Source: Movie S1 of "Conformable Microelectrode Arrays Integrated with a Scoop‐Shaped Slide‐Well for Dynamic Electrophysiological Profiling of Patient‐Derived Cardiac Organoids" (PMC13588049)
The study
The authors grow 3D cardiac organoids from human induced pluripotent stem cells of healthy donors and patients with Duchenne muscular dystrophy (DMD, dystrophin deficiency). They place them on a thin, flexible six-channel microelectrode array (MEA) to record electrical signals while filming contraction and relaxation.

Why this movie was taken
It is part of the description of the tapered version of the slide-well, and shows two organoids loaded together. Single grayscale panel, apparently transmitted light; no fluorescent marker is mentioned. On-screen labels mark the slide-well (PDMS walls), the six-channel MEA and two dark DMD cardiac organoids side by side, headed "Fused cardiac organoids". The labels are present at the start and absent at the end. No drug is mentioned for this movie. Playback is labelled 2x speed; no clock is printed. The methods give 0.15 s between images for motion analysis, but whether this applies here is unsure. Scale bar 500 µm.

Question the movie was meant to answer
Do the two organoids move while held in the well, and how do their movements compare in timing and position?

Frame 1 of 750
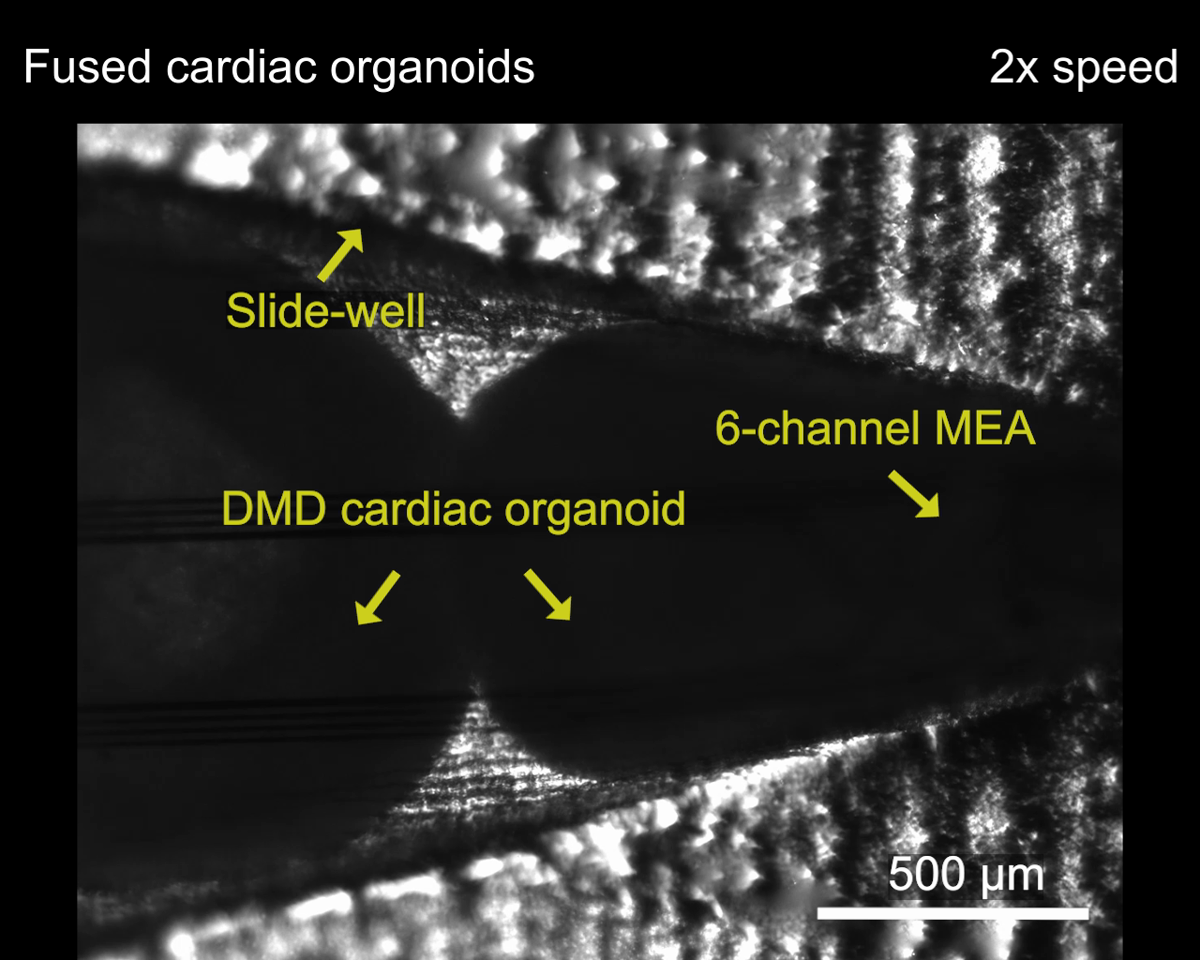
Two cardiac organoids, grown from the stem cells of a DMD patient, lie end to end in the tapering PDMS well over the thin six-channel MEA. In cardiac tissue generally, pacemaker-like cells depolarise spontaneously, the action potential spreads through gap junctions, and calcium entry triggers sarcoplasmic reticulum release that makes sarcomeres shorten; calcium reuptake then lets them relax. Dystrophin normally ties the actin cytoskeleton to the membrane's dystroglycan complex and extracellular matrix. In other DMD cardiomyocytes, its loss leaves the membrane fragile and disturbs calcium handling and rhythm.

The tissue is thick and dense enough to block nearly all transmitted light, so individual cells and sarcomeres are hidden and the organoid edges must report contraction. The rounded shoulders of the two organoids meet across a neck roughly 500 µm wide, leaving a bright wedge of open space against each wall. Such broad contact fits the "fused" label, but a silhouette cannot separate true cell-to-cell coupling from two bodies pressed together by the taper. One frame also cannot show whether either is contracted or relaxed. The test is whether both shoulders move, and whether together: a shared rhythm would suggest electrical coupling, although one organoid could also passively tug its neighbour.

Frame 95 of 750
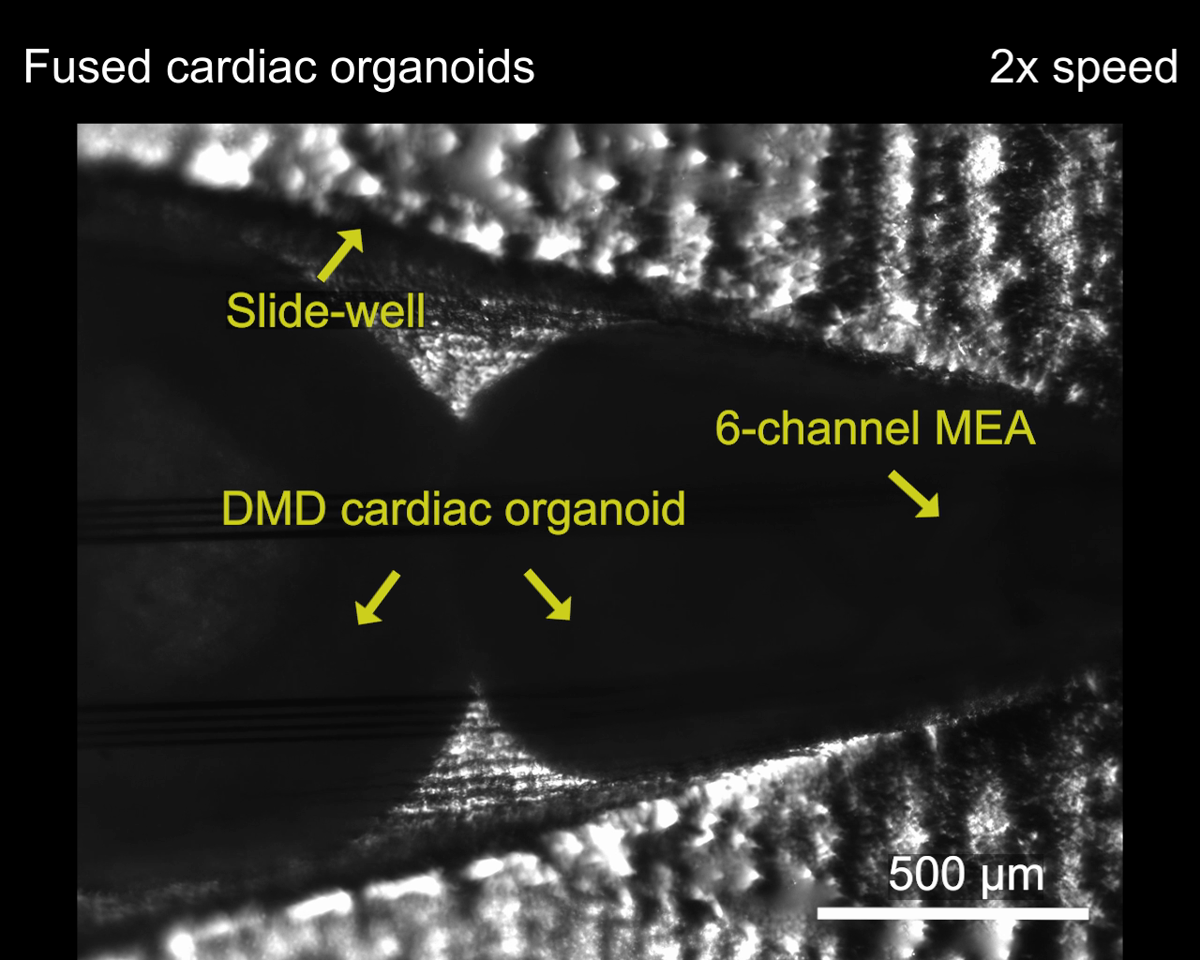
Neither organoid shortens over this interval: the shoulders on both sides of the neck, the neck's width and the tissue edge along each PDMS wall keep their positions throughout. The simplest reading is that both are at or near their resting length, with calcium low in the cardiomyocytes and most myosin detached from actin, although a sustained, unchanging tension would look the same.

This does not show that the tissue is electrically silent. Cells could fire while the taper and neighbouring tissue hold the edges nearly still, or move the opaque interior without shifting its outline. Nor can the stillness be blamed on dystrophin loss, since there is no healthy organoid here for comparison. The steady edges do show that the pair is not sliding in the well, giving a stable baseline for later movement. Coupling across the neck remains untested.

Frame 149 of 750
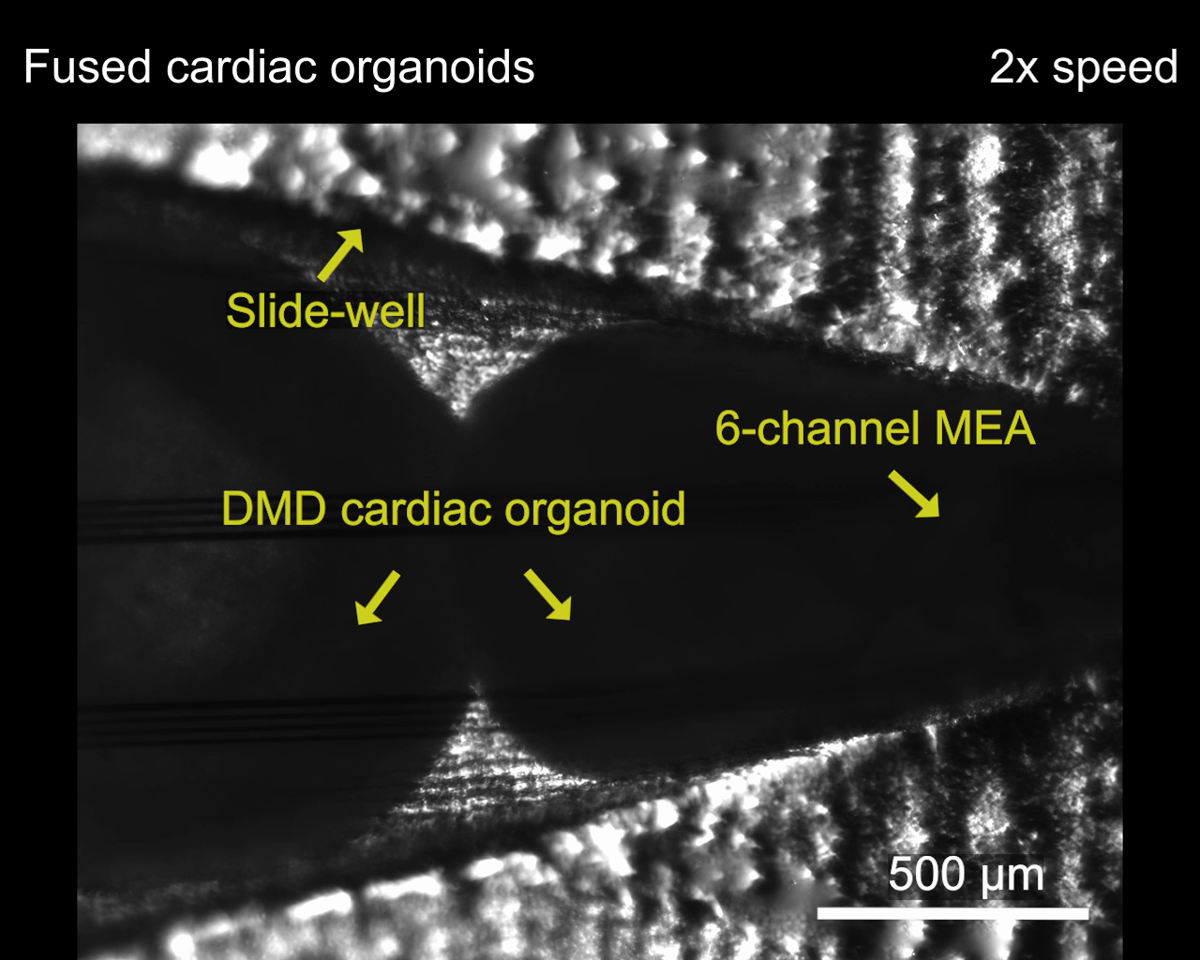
Neither organoid contracts over this interval. The shoulders on both sides of the neck, both open wedges and the narrow-end organoid's margin along the PDMS keep their positions, with no shift larger than about a micrometre.

The steady outline argues against slow, progressive shortening or a gradual pull of one organoid on the other. It fits cardiomyocytes resting between beats, with calcium held low by reuptake into the sarcoplasmic reticulum and extrusion from the cell. Nearly isometric contraction remains possible, in which sarcomeres build force while the walls and neighbouring tissue keep the outline from moving. Electrical activity and coupling across the neck therefore remain unresolved.

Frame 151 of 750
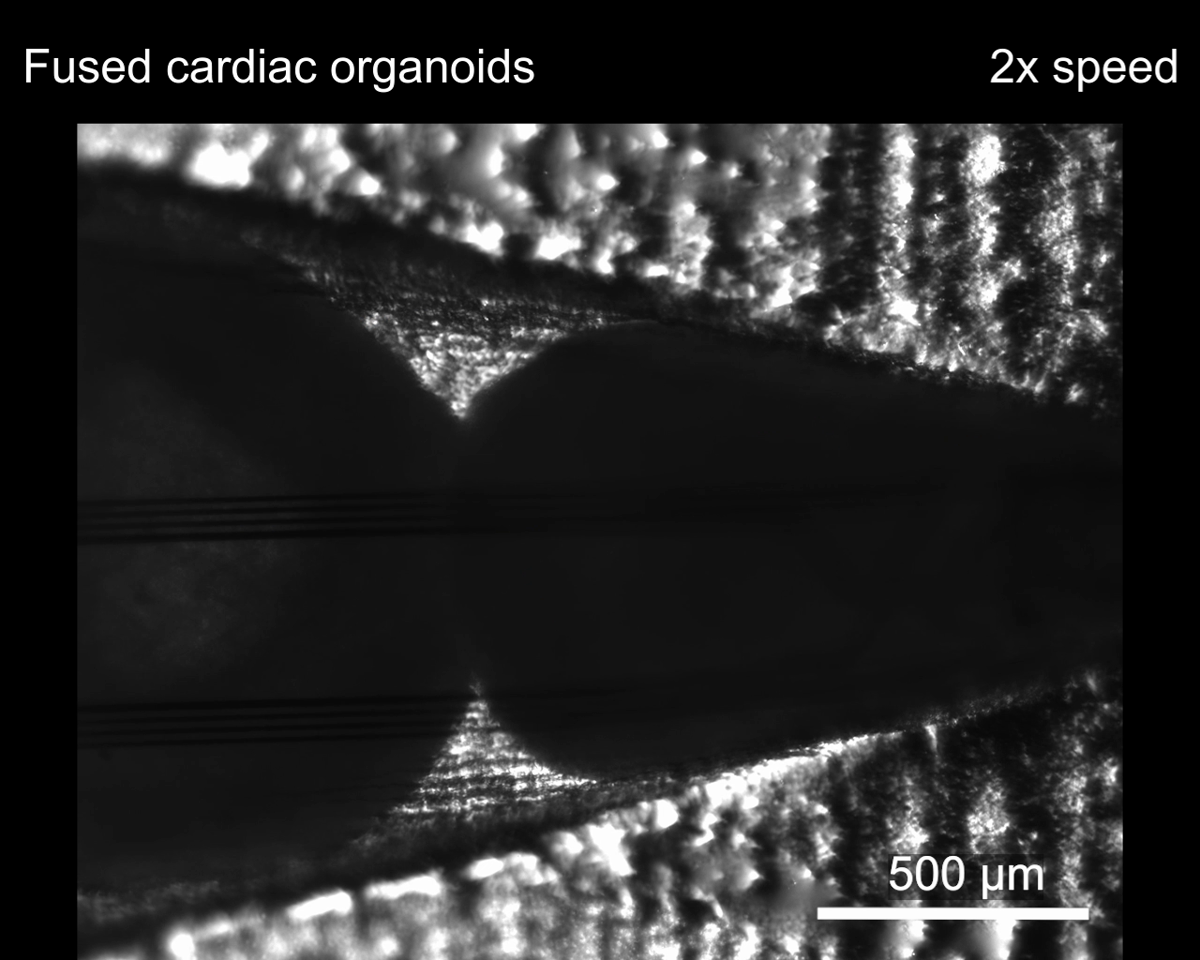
Both organoids remain at the same length over these two frames. Removal of the labels is the only clear change, and the shoulders, the neck and both open wedges keep their positions. The cardiomyocytes are probably still between beats, but two closely spaced frames cover too little time to say anything about rhythm.

The full shoulder of the wide-end organoid is now exposed, curving from the neck toward the PDMS wall, so its free edge can be compared directly with its neighbour's. These unsupported edges are probably where shortening would show best, because the wall does not hold them. The MEA's conducting lines can be followed past the wide-end organoid to the neck, then fade against the narrow-end organoid. That tissue may be thicker or denser, although focus or electrode layout could also explain the fading. Neither view shows whether action potentials cross the neck.

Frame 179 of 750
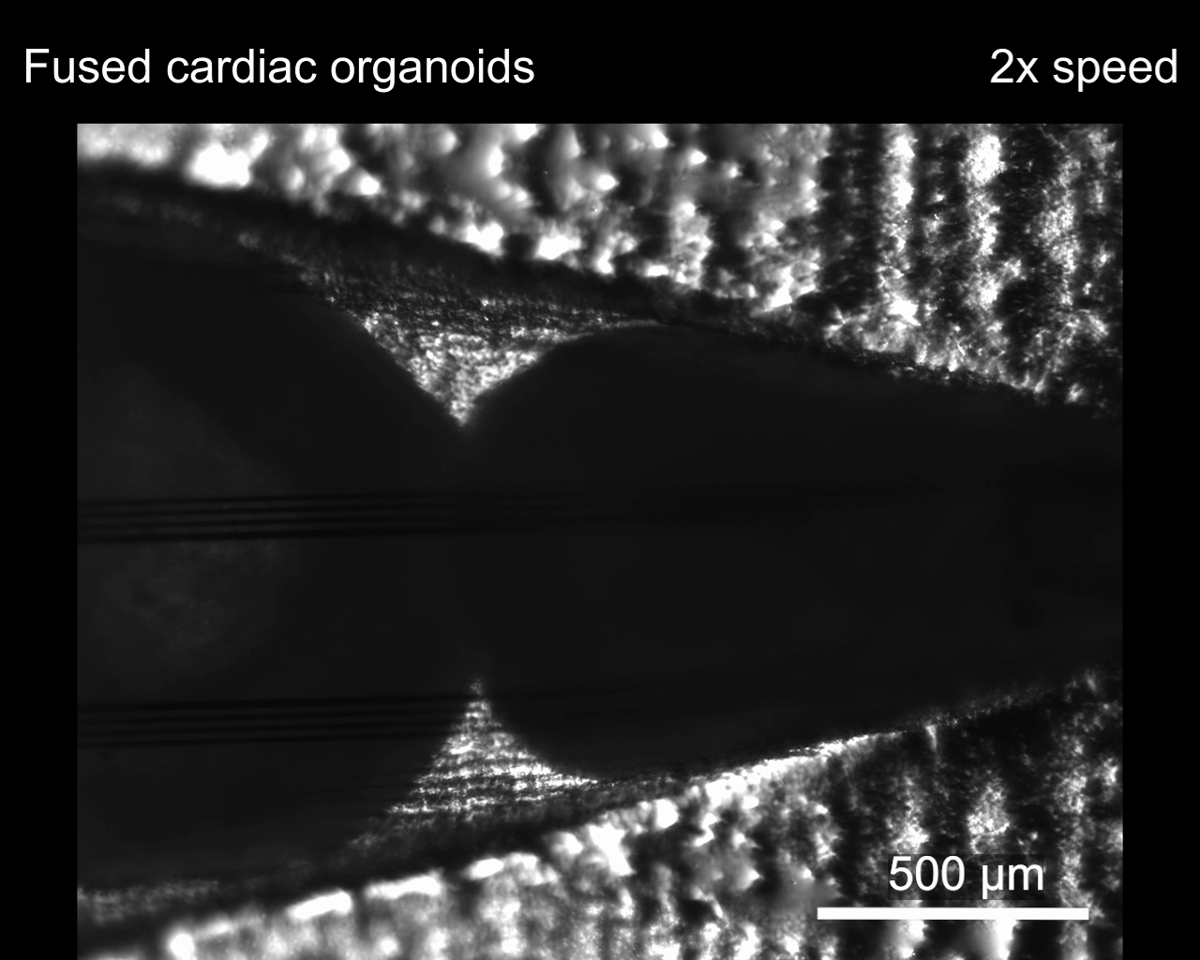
Both organoids begin the first visible contraction, probably as calcium released in their cardiomyocytes lets myosin pull on actin. The wide-end organoid stirs first: at frame 177 its facing shoulder has drawn in by only about 1 µm while its neighbour's still holds its resting edge. By 179 that shoulder has retreated about 6 µm and a thin gap is widening along the opposite wall, hundreds of micrometres from the neck. The narrow-end organoid's shoulder has meanwhile pulled back roughly 10 µm from the other PDMS wall, and the open wedge there deepens toward the neck and lengthens along the wall. The walls and electrode lines stay fixed, so a shift of the whole field does not explain it.

The abrupt onset fits an action potential recruiting many cells together better than slow creep or remodelling. The narrow-end organoid's opposite shoulder moves only 2–3 µm so far, so wall contact or tissue thickness may restrain that side, or shortening may be uneven.

An early start in the wide-end tissue, far from the neck, is hard to explain as its neighbour pulling it and suggests that excitation begins there. The lead is tiny, though, and shared excitation and mechanical triggering across the neck both remain possible. Relaxation has not yet been seen.

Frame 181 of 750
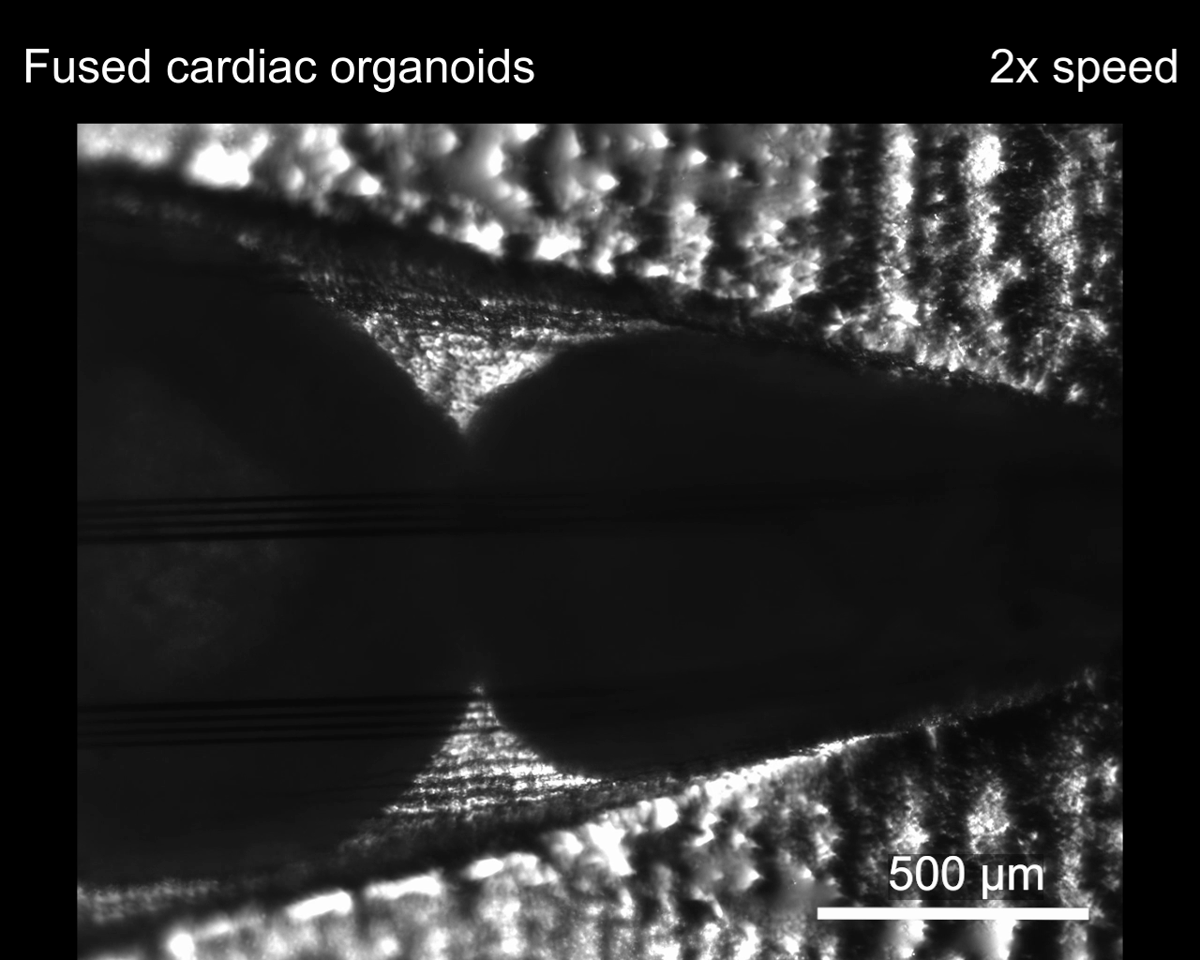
Both organoids are still shortening, so their cardiomyocytes are probably still cycling cross-bridges while calcium is high. The narrow-end organoid's shoulder withdraws about another 19 µm from the same PDMS wall, and the tip of that wedge cuts about 10–15 µm deeper into the neck. No edge has yet returned, so this is the shortening phase continuing, with no sign of relaxation.

The opposite side moves too, but less: the narrow-end organoid's other shoulder draws in by about 5 µm and the wide-end organoid's by about 6 µm. The narrow-end motion is therefore lopsided, not one-sided, as if that side were held by the wall or its tissue contracted unevenly.

The wide-end organoid's facing shoulder retreats about another 5 µm, and the gap along its far margin, hundreds of micrometres from the neck, keeps widening. Tissue so far away is unlikely to be drawn in simply by the neighbour, which favours a contraction of its own. The two now shorten together, but the edges cannot show whether action potentials cross the neck.

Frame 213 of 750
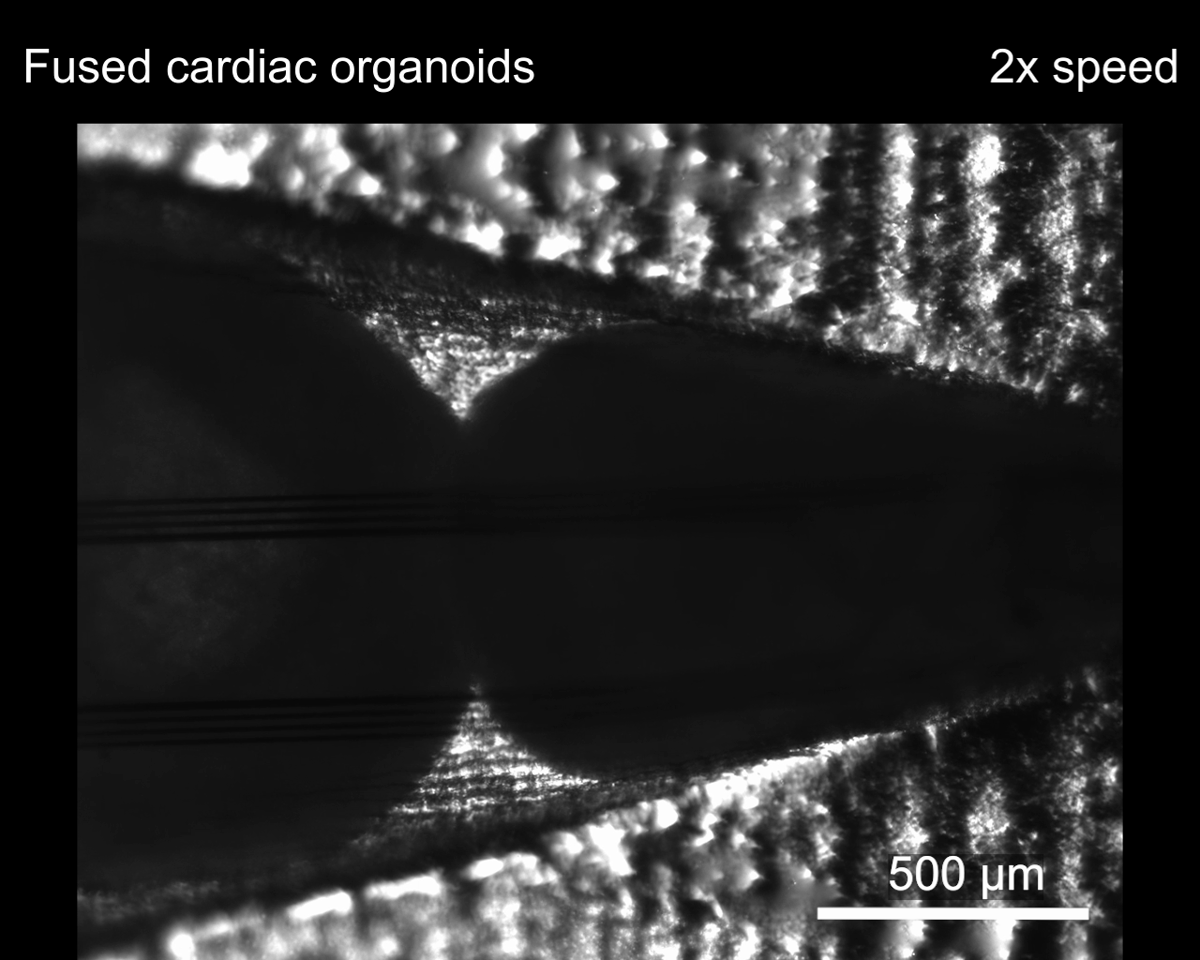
The pair finishes shortening and then relaxes. The narrow-end organoid's shoulder first withdraws about another 20 µm, reaching a total of nearly 50 µm at about frames 187–189, when the wedge is deepest. It then eases back toward the PDMS wall and the wedge tip retreats roughly 30–40 µm from the neck. Shortening took about 10 frames, whereas the return spreads over more than 20 and is slowing by the end. That asymmetry fits cardiomyocytes clearing calcium, mainly back into the sarcoplasmic reticulum, as cross-bridges detach and stretched tissue recoils. Whether dystrophin loss slows this return cannot be judged without a healthy organoid.

The opposite shoulder of the narrow-end organoid moves about 14 µm in all and peaks later, near frame 193. The beat is therefore uneven in both size and timing across that organoid, perhaps because that side is loaded by the wall or activated later.

The wide-end organoid swells back over the same period, refilling slivers of open space along both walls, some of them hundreds of micrometres from the neck. Its facing shoulder and the far margin along the opposite wall are half recovered two to four frames before its neighbour's leading shoulder. Movement that far away, returning early, makes a contraction of its own likely. Shared timing suggests coupling but does not prove that action potentials cross the neck.

